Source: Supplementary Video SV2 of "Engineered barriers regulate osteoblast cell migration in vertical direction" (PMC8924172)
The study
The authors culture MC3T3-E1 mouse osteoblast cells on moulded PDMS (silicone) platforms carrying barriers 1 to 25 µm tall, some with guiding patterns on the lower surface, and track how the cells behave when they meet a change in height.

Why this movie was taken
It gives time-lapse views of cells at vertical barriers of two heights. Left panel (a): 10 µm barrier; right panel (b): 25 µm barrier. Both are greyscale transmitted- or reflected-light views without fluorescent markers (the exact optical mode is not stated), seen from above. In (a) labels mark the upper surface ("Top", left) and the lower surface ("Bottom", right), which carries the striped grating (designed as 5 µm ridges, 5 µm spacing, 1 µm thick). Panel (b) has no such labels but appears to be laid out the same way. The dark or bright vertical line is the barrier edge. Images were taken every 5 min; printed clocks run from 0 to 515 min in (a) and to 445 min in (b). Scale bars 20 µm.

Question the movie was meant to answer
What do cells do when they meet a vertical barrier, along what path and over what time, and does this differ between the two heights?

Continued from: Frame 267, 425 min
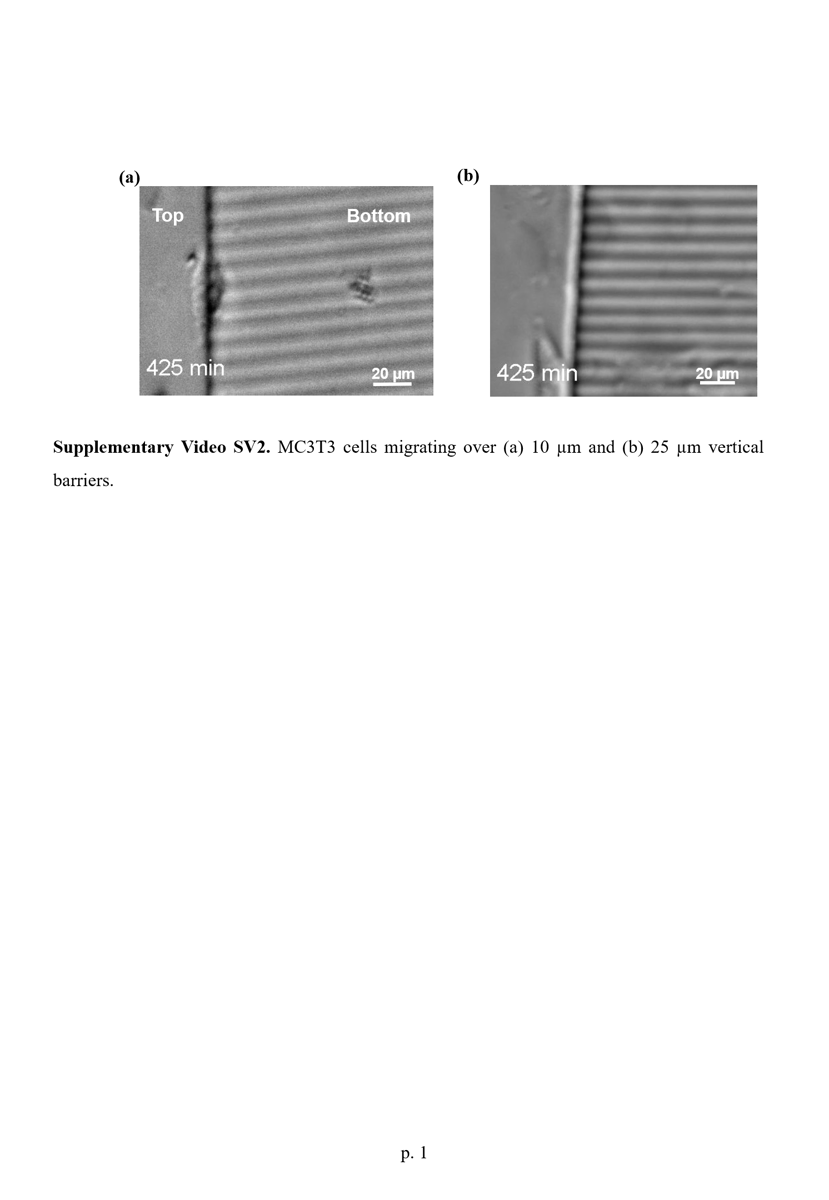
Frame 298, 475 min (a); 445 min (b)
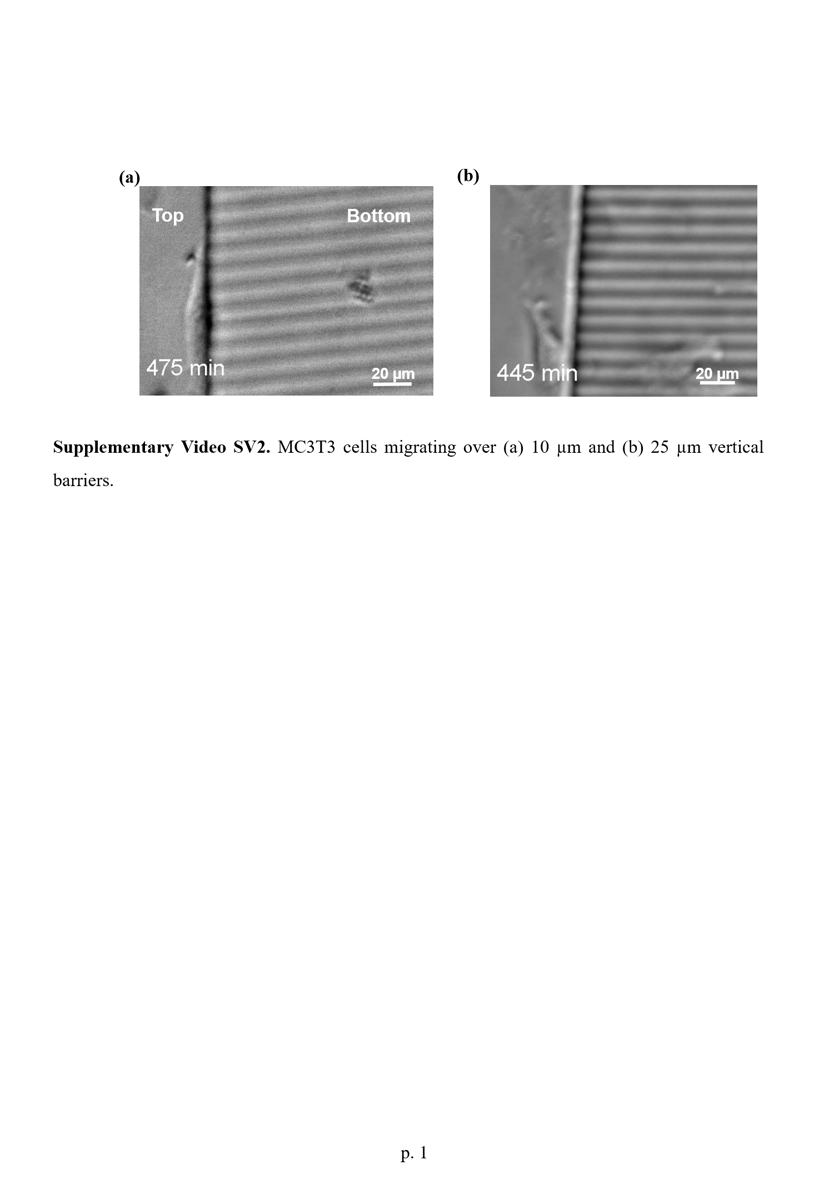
The osteoblast at the 10 µm barrier turns its new foothold into a near-complete crossing. At 425-430 min its body still bulges several micrometres over the floor. This bulge shrinks steadily to less than half by 450-455 min and is nearly gone by 475 min, while the margin on top lengthens along the rim from about 45 to at least 60 µm and the remaining bulk slides along the wall the same way. Its reach inward stays at several micrometres, so the cell probably builds adhesions along the upper corner while contraction draws the body up. Unlike the sudden clearance at 25 µm, this last step is gradual, perhaps because the stretched rear had already been released. A dark strip remains at the wall, where cell material may persist. From the thin wall contact at 285-300 min to near-clearance took about 175-190 min, against roughly 310 min at 25 µm, but one cell per height cannot establish a height effect.

On top of the 25 µm wall, the osteoblast extends a knob-tipped process by about 10 µm, mostly along the rim and back toward the other flat cell, and it forks by 445 min, when that recording ends with the two nearly touching. The floor cell below re-spreads.

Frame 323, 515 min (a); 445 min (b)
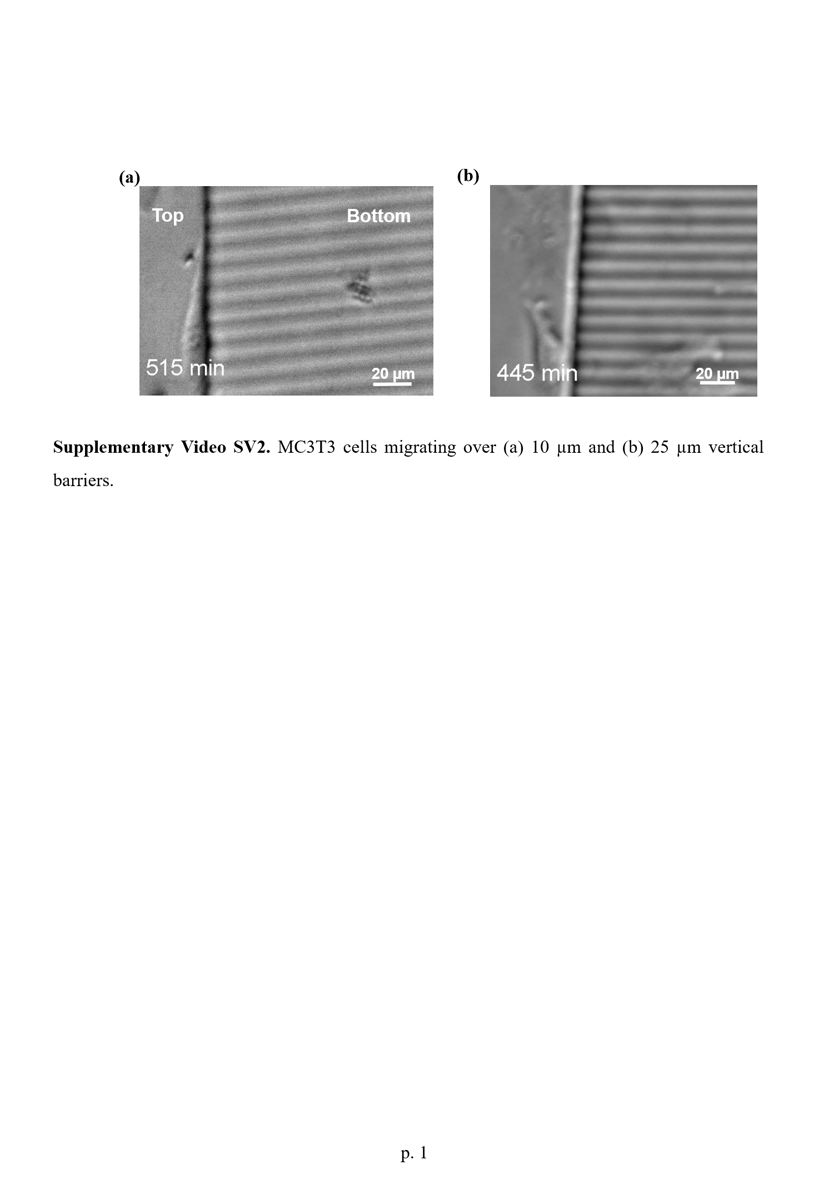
The osteoblast at the 10 µm barrier all but finishes its climb in projection, drawing its remaining bulk over the rim. The dark thickening against the wall, probably cell material still on the vertical face, shrinks and slides along the wall under the cell's broad end. By 490-500 min most of it is gone, but a small nub a few micrometres across stays at the foot to 515 min, so a last attachment may remain. Meanwhile the part on top fills out into a thicker wedge, with its broad end reaching about 10-12 µm from the edge by 515 min and its other end tapering along the rim. The cell thus travels along the edge while it climbs, its bulk moving roughly 25 µm since 440 min. Actomyosin contraction against the upper adhesions probably pulls the body up steadily. The nucleus is not clearly resolved.

Thin wall contact to clearance of most of the cell took roughly 200 min, compared with about 310 min at 25 µm. Both cells reached the top only after a rim foothold held, and both then lingered along the edge. These two cells show that either height can be climbed, but not how height affects speed or success. The 25 µm recording adds nothing after 445 min.

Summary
MC3T3-E1 osteoblasts climb these walls when the front gains an upper hold that lasts under load and the rear lets go. Integrin adhesion and actomyosin contraction probably drive this, though neither is labelled. Ridge guidance was incomplete: cells often lay obliquely or spread across the ridges.

At 25 µm, the cell touched the wall by 10-15 min, then repeatedly spread, probed the rim and contracted. Attempts around 140-150, 190-205 and 215 min failed; the body left the wall by 240 min, apparently keeping a thin process at its foot, and was back by 280 min. From 285 min its tip held at the rim, by 320 min it had spread on top, and by 325 min the floor portion had gone. It stayed near the edge until 445 min. Another flat cell came along the top toward it, and between 390 and 395 min the climber gave up about 40 µm of rim beside that cell.

At 10 µm, a flat leading margin touched the wall from about 265-300 min, and the front held there from 325-330 min and spread. A thin reach onto the top appeared at 380 min, and the taut tail recoiled between 395 and 400 min. The upper margin then grew, the cell straddled the rim by 425 min, the floor side was nearly clear by 475-500 min, and the cell lay beside the edge at 515 min with a small remnant at the foot.

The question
The movie answers partly. It shows clearly that one osteoblast can climb each height, and by what path: wall contact, lateral spreading or probing, a rim foothold, then withdrawal from the floor. For 25 µm, see 145 min (failed attempt), 320 min (straddling) and 325-340 min (clearance). For 10 µm, see 295-300 (thin contact), 325-330, 380, 395-400, 425 and 475-515 min. First clear contact to clearance took about 310 min at 25 µm and roughly 200 min at 10 µm. Lasting foothold to clearance took about 40 min at 25 µm; at 10 µm it took about 110 min from the first thin reach and 65-75 min from straddling. With one crossing per height and different starting states, no height effect is shown. A companion movie at 5 µm shows one cell climbing about 80 min after contact, one moving sideways and one turning back, so climbing is only one outcome. A later paper, citing the study behind this movie, says taller barriers hinder MC3T3-E1 vertical migration (PMC13413221), but that cannot be read from these two cells. The vertical face and nuclei are not resolved.

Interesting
Both osteoblasts lingered along the rim after climbing, and the 5 µm climber in the companion movie stayed beside it for over 100 min. The edge may stabilise adhesions, or the convex corner may align stress fibres; at 25 µm the other cell may also have hemmed the climber in. The lingering is clear, but the cause is a guess and the 10 µm follow-up is short. Longer tracking of isolated cells on sharp and rounded edges, with labelled paxillin and actin, would test it.

Rear release did different work in the two climbs. At 25 µm a broad foothold came first and floor clearance was sudden. At 10 µm only a thin foothold existed when the tail recoiled; the upper hold then grew over about 25 min before the body lifted. Stored tension may help lifting but seems neither sufficient nor tied to one order. I am fairly confident of the timing, less of the mechanism. Laser-cutting the tail, or mild myosin inhibition, at defined stages would test it.

The 25 µm cell failed repeatedly, then succeeded after bringing its body back to a different stretch of wall. Success may be a chance event per attempt, or depend on local wall chemistry or texture. Confidence is low with one cell. Attempt statistics on uniformly and patchily fibronectin-coated walls would separate these.

